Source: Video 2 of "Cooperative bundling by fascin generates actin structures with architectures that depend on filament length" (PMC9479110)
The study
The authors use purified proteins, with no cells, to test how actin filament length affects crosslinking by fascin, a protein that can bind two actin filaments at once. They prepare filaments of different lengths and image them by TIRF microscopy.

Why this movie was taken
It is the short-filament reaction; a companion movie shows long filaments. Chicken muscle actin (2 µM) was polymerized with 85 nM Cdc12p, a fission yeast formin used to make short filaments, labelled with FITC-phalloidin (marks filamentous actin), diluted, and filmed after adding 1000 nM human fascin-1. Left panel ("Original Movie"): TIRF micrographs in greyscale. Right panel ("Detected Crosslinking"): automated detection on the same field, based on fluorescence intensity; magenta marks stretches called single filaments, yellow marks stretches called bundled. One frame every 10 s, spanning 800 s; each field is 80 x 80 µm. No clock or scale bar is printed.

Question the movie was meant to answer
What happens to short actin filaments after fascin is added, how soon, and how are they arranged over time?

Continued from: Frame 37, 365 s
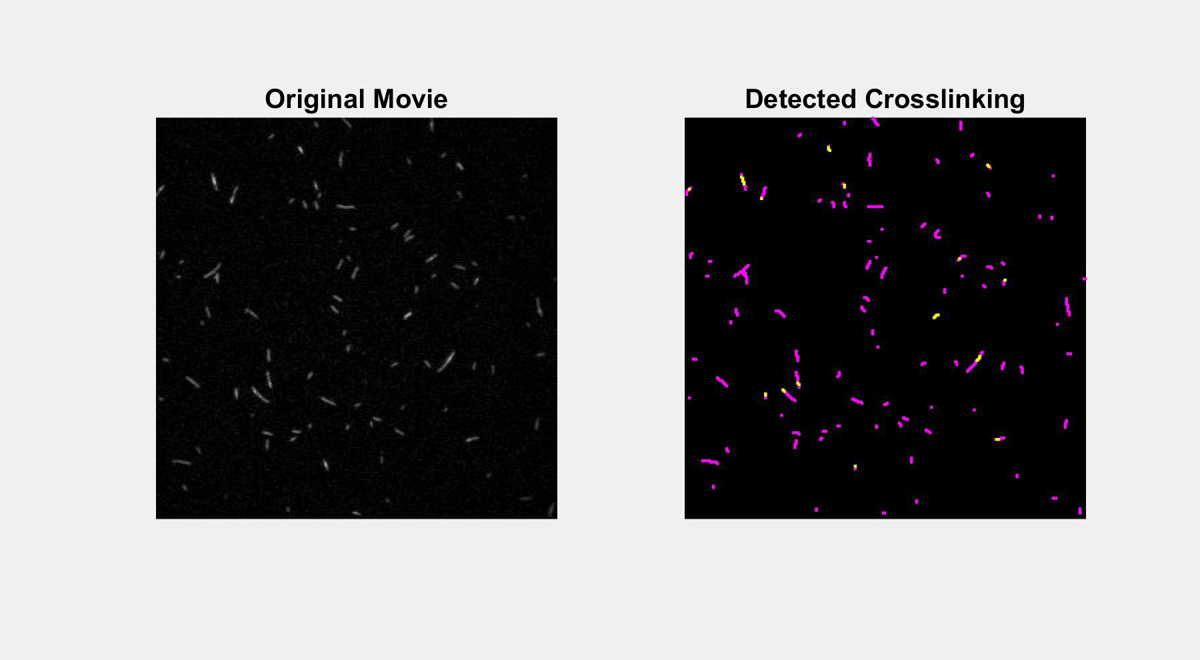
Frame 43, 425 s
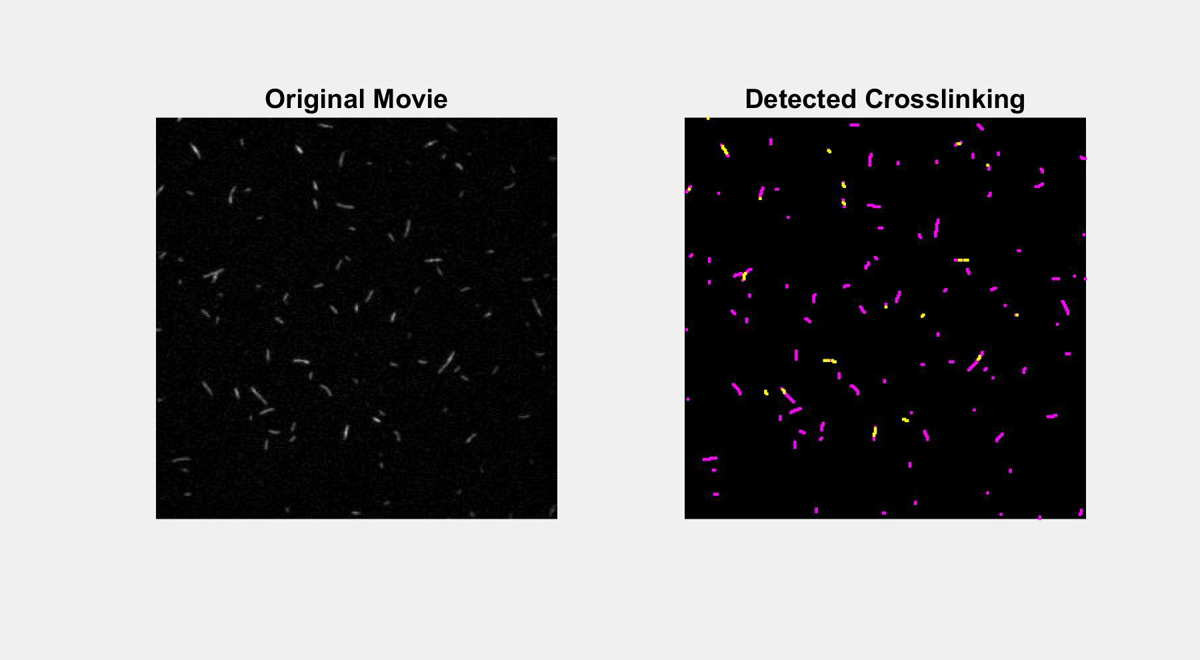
Fascin is still adding small bundles, and in a few it now seems to hold filaments along more of their length. Bundled sites rise from about fifteen to about twenty, though most filaments remain single. At upper right, a small bundled spot stays almost in place and spreads into a nearly wholly bundled line about 2–3 µm long by 425 s. Left of centre, a filament with a bundled end from 395 s becomes bundled along most of its length. Both fit partners sliding into fuller register, or a new partner binding, with further fascin links probably following.

The wholly bundled object right of centre survives while turning, supporting a crosslinked pair, though it is only a speck by 425 s. The upper-left pair and the staggered bundle persist without clearly lengthening.

The left-side branched figure now keeps a bundled stretch from 375 s, on its short arm and then at the junction. My earlier view that it was failing to crosslink may be too strong, although crossing filaments could also simply add their light there.

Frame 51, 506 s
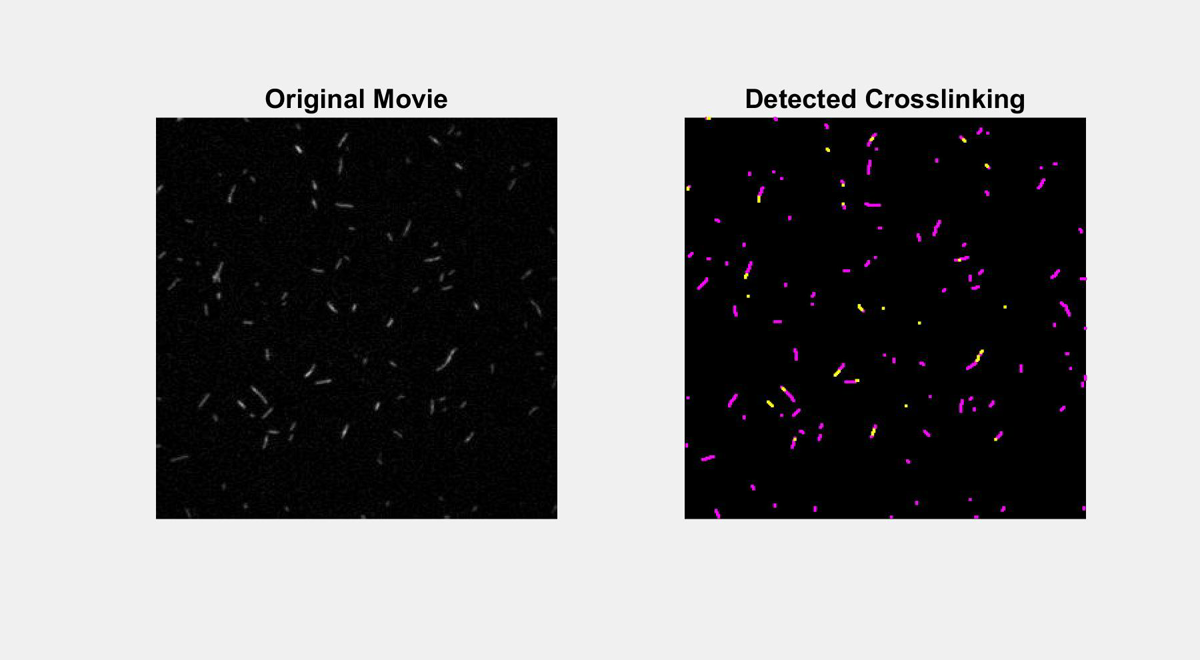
Fascin is now maintaining many small bundles more than adding new ones. Bundled sites fluctuate between about nineteen and twenty-seven, so the twenty-five at 506 s is within their flicker. New captures probably roughly balance losses, and most filaments remain single.

Left of centre, a bundled filament joins a neighbour in a curved line about 3–4 µm long at 456 s. The pair then folds into a hook at 466 s and by 506 s lies as two separate pieces, each with a bundled part. Contact between bundles therefore seems no easier to fix than contact between filaments: the ends probably offered too few links and acted as a hinge.

The staggered bundle right of centre extends its bundled stretch toward its outer tip, from about a quarter to around two-fifths of its length, without getting longer. Its partners may have slid into a little more register or taken up a small piece; its tail stays mostly single. The left-side branched figure swings toward a steep line while its bundled spot shifts, so that junction is flexible. The upper-left pair stays bundled while drifting to the field edge and is gone at 506 s, probably having left the view. At upper right, the line I read as zipping up falls back to single at 496 s, so that gain was unstable or partly detector flicker.

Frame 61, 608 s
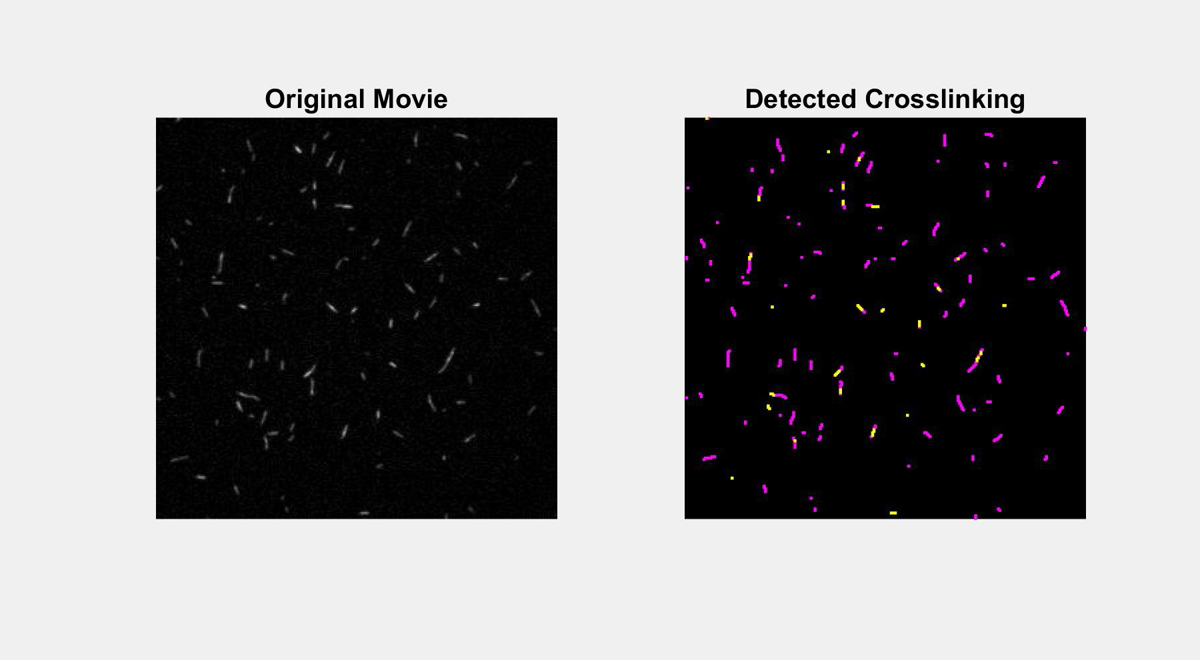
Fascin now keeps a dispersed population of small bundles near a plateau: about twenty-five sites are scored bundled at both 506 and 608 s. Whether that is a gain over the twenty seen earlier is uncertain, because the dye is bleaching. A single filament that has stayed near the lower left edge since the start has lost about a third of its light, and the level at which stretches are scored bundled has fallen with it. Counted against an unchanged brightness level, bright stretches stay near twenty from about 400 s. Most filaments remain single, so captures and losses probably nearly balance, although surface attachment could also limit new pairings.

Neighbouring bundles still do not fuse. Left of centre, the two pieces of the former hook lie almost side by side at 527–537 s, separate, join in a bundled V at 587 s, then swing to a new angle by 608 s. Their tips probably share too little aligned overlap for fascin to stiffen the joint. At lower left, a filament and a small bundle likewise meet at an angle from 577 s without merging.

The staggered bundle right of centre keeps its overlap and tail. The left-side branched figure is bundled along more of its length at 527 s, but loses its branch afterward and ends as a filament bundled only at one end, so that junction was not a secure crosslink.

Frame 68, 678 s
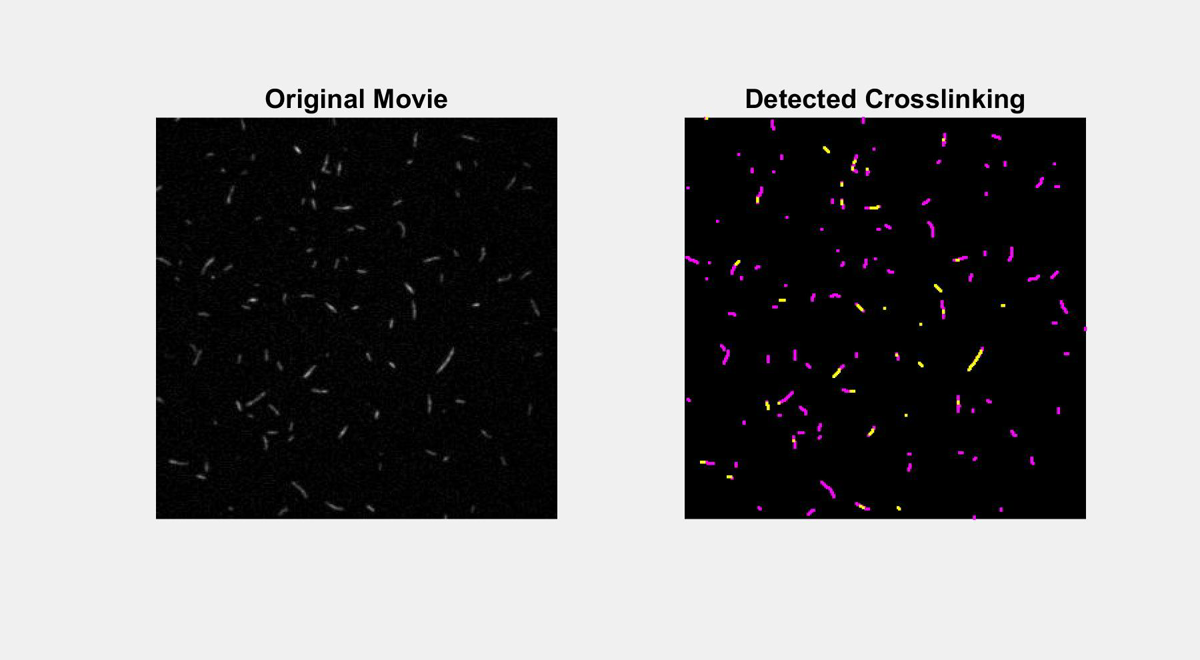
Fascin has probably captured extra filaments at two places, the clearest local growth so far. The staggered bundle right of centre keeps its single-filament tail through 648 s, when a short filament that had hovered nearby lies against the tail's free end. By 658 s that neighbour is no longer separate and the tail is scored bundled along most of its length, which holds through 678 s. The tail's half gains more than a third in fluorescence while the other half does not brighten, and the bundle stays about 5–6 µm long, so the newcomer filling the exposed tail fits better than the old members sliding. The tail, already held by the bundle, may offer a steady and aligned docking site.

The second capture is at the lower left edge. A filament that had stayed single and almost in place since the start gains a bundled end at 638 s and keeps it through 678 s. That end is about twice as bright as the rest, as one short partner lying alongside would make it. A filament held still can therefore be a good target.

Elsewhere, the bundled V left of centre has come apart by 628 s into separate pieces, each keeping a bundled part, again suggesting that fascin holds side-by-side overlaps better than tip joints. Bundled sites rise from about twenty-five to just over thirty, but as the dye bleaches, some of that rise may come from brighter, less-bleached newcomers. Most filaments remain single.

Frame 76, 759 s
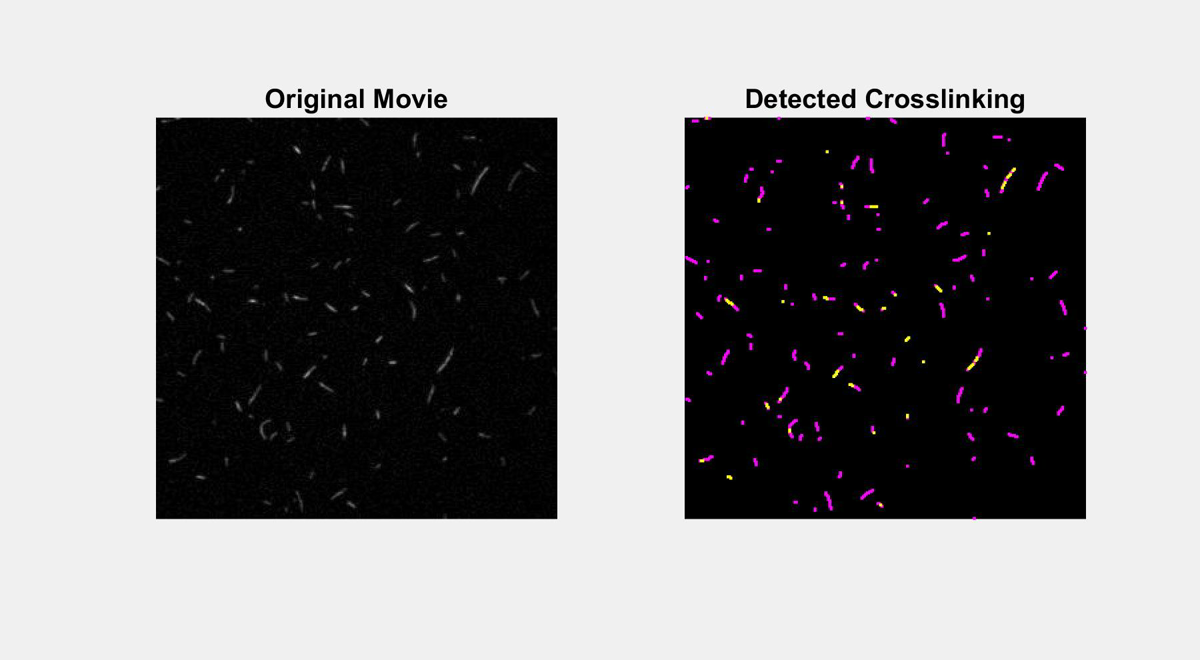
Fascin-bundled filaments probably also form in solution and then settle. Near the upper right, a straight line about 6 µm long is absent at 699 s and present at 709 s, already bundled along most of its length and about twice as bright as single filaments in that part of the field, even before bleaching. It stays nearly in place through 759 s. No gradual lengthening is visible, so arrival from above fits better than local assembly, although it could have drifted in or assembled between frames.

The single filament beside it was there already, and it lengthens at the same time. It is about 3 µm long until 699 s, when a short filament stands at its tip; at 709 s the short one is gone as a separate object and the filament is about 5 µm long, carrying the light of the two combined. It remains one thin line, scored single, through 759 s, so this end-to-end joint outlasts most. It could be annealing, or a crosslinked overlap too short to resolve.

Right of centre, the bundle's former tail stays bundled along most of its length at 759 s and remains its brightest part, which supports a lasting third member. The opposite tip now reads single, mainly because it has dimmed to the detection cutoff.

At lower left, short filaments gather into a tight curve, with a bundled spot. Actin is too stiff to bend that sharply easily, so this is probably several filaments meeting at angles. Bundled sites stay above thirty, so gains and losses roughly balance, and most filaments remain single.

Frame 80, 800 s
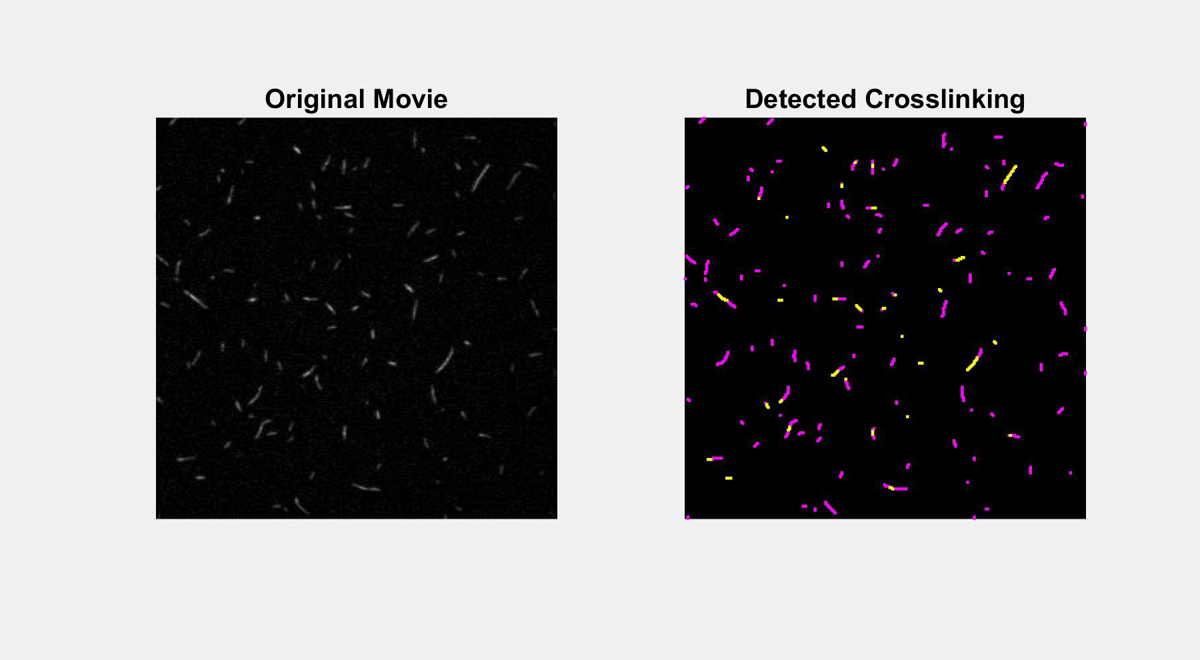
Fascin ends the movie holding many small, scattered bundles, and one of them gains and aligns a partner. At the left side, a partly bundled filament about 4 µm long has a single filament about 2 µm long moving beside it for several frames, touching its end at 759 s. The two become one bent shape at 770 s, still kinked at 780 s, and are nearly straight and about 5–6 µm long by 790–800 s. The merged shape keeps the light of both members. The newcomer probably joined at the end, then swung into side-by-side overlap where fascin could add links and stiffen the joint. Tip contacts can therefore sometimes mature, although most do not: left of centre, two pieces meet in a hook at 790 s and are apart by 800 s, and the tight curve at lower left loosens.

The upper-right bundle stays bundled almost throughout without capturing its neighbour, which keeps its added length. The right-of-centre bundle holds its former tail, while its opposite tip reads single.

Overall, convincing lasting pairs appeared only after about 220–260 s and accumulated to about twenty sites by 400 s. The later rise to roughly thirty is less certain, since bleaching lowers the brightness needed to be scored bundled. Most filaments remain single and no connected network forms, probably because short overlaps hold few fascin links and contacts often fail, with surface attachment possibly limiting alignment too.

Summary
Short actin filaments diffuse, meet and rotate, while fascin can hold them together only if they overlap side by side. Phalloidin stabilizes the actin, so apart from dye bleaching the changes should mainly reflect filaments arriving, moving and joining. At 0 s the filaments are separate and all scored single. For about 200 s they meet, cross and come apart; one stretch is scored bundled from 152 to 182 s, but it brightens only by about a fifth and every filament is single at 192 s. From about 223–263 s a few much brighter pairs persist while turning or drifting, as expected if fascin links them. Bundled sites then rise from about nine at 294 s to about twenty by 385–425 s, and more slowly to about twenty-five at 506 s and just over thirty by 670–800 s. Objects containing a bundle are typically 2–3 µm long, a few reach 5–6 µm, and most filaments remain single. Many contacts made at tips or angles fail, probably because they hold too few links, but a few fold or swing into side-by-side pairs, at about 273–294 s and 759–790 s. Filaments in view rise from about 77 to 110, probably by settling, which may contribute to the rise.

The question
The movie answers this partly. After fascin is added, short filaments form small, scattered bundles. Isolated detections appear from 10 s, but lasting bundles appear only after about 220–260 s and accumulate mainly between then and 400–450 s. The 0 and 192 s frames show no bundling, 294 s shows the first lasting pairs, and 506 and 800 s show more sites still dispersed among single filaments, with no connected network. The slow later rise is uncertain. Filaments that stay in view bleach, one losing a third of its light by 608 s, and the cutoff for bundling falls with them, as a published version of this method allows (PMC10924227). About a third of the filaments scored single in the first 140 s would exceed the cutoff in use at the end, so less-bleached newcomers could be miscounted. Against a fixed brightness the number stays near twenty after 400 s. Filament number per bundle and polarity are mostly unresolved. Brightness can also mistake crossings for bundles: the companion long-filament movie already scores some crossings as bundled at 0 s. There, bundled stretches grow to 10 µm or more and carry about half of the filament signal by the end, against about 0.3 here, but it used 1400 nM fascin rather than 1000 nM. There is no fascin-free control, so length is not proved to cause the delay or arrangement.

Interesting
1. Two upper-left filaments stay close or touching, on and off, for about nine minutes. They meet mostly at an angle, and although the short arm is scored bundled from 375 s, they never settle side by side and separate after about 530 s. They may be antiparallel, which fascin disfavours in other work, or held apart by the surface. Confidence is low. Polarity-marked filaments and altered tethering could separate these.

2. Filaments already held in place capture others. The right-of-centre bundle keeps a single tail for minutes, then a short filament reaches it at 648 s; the tail half brightens by more than a third and stays bright to 800 s. At the lower left edge, a filament single for over ten minutes gains a bundled end at 638 s, twice as bright as the rest. A steady, aligned target may help fascin. Confidence is moderate for both captures, low for the reason. Two-colour filaments and labelled fascin, filmed faster, would test it.

3. An upper-right bundle appears between 699 and 709 s already about 6 µm long, mostly bundled and twice as bright as singles nearby. It may have assembled in solution, so surface counts could mix local capture with settling. Confidence is moderate. Sampling the solution over time, or imaging above the surface, would test it.

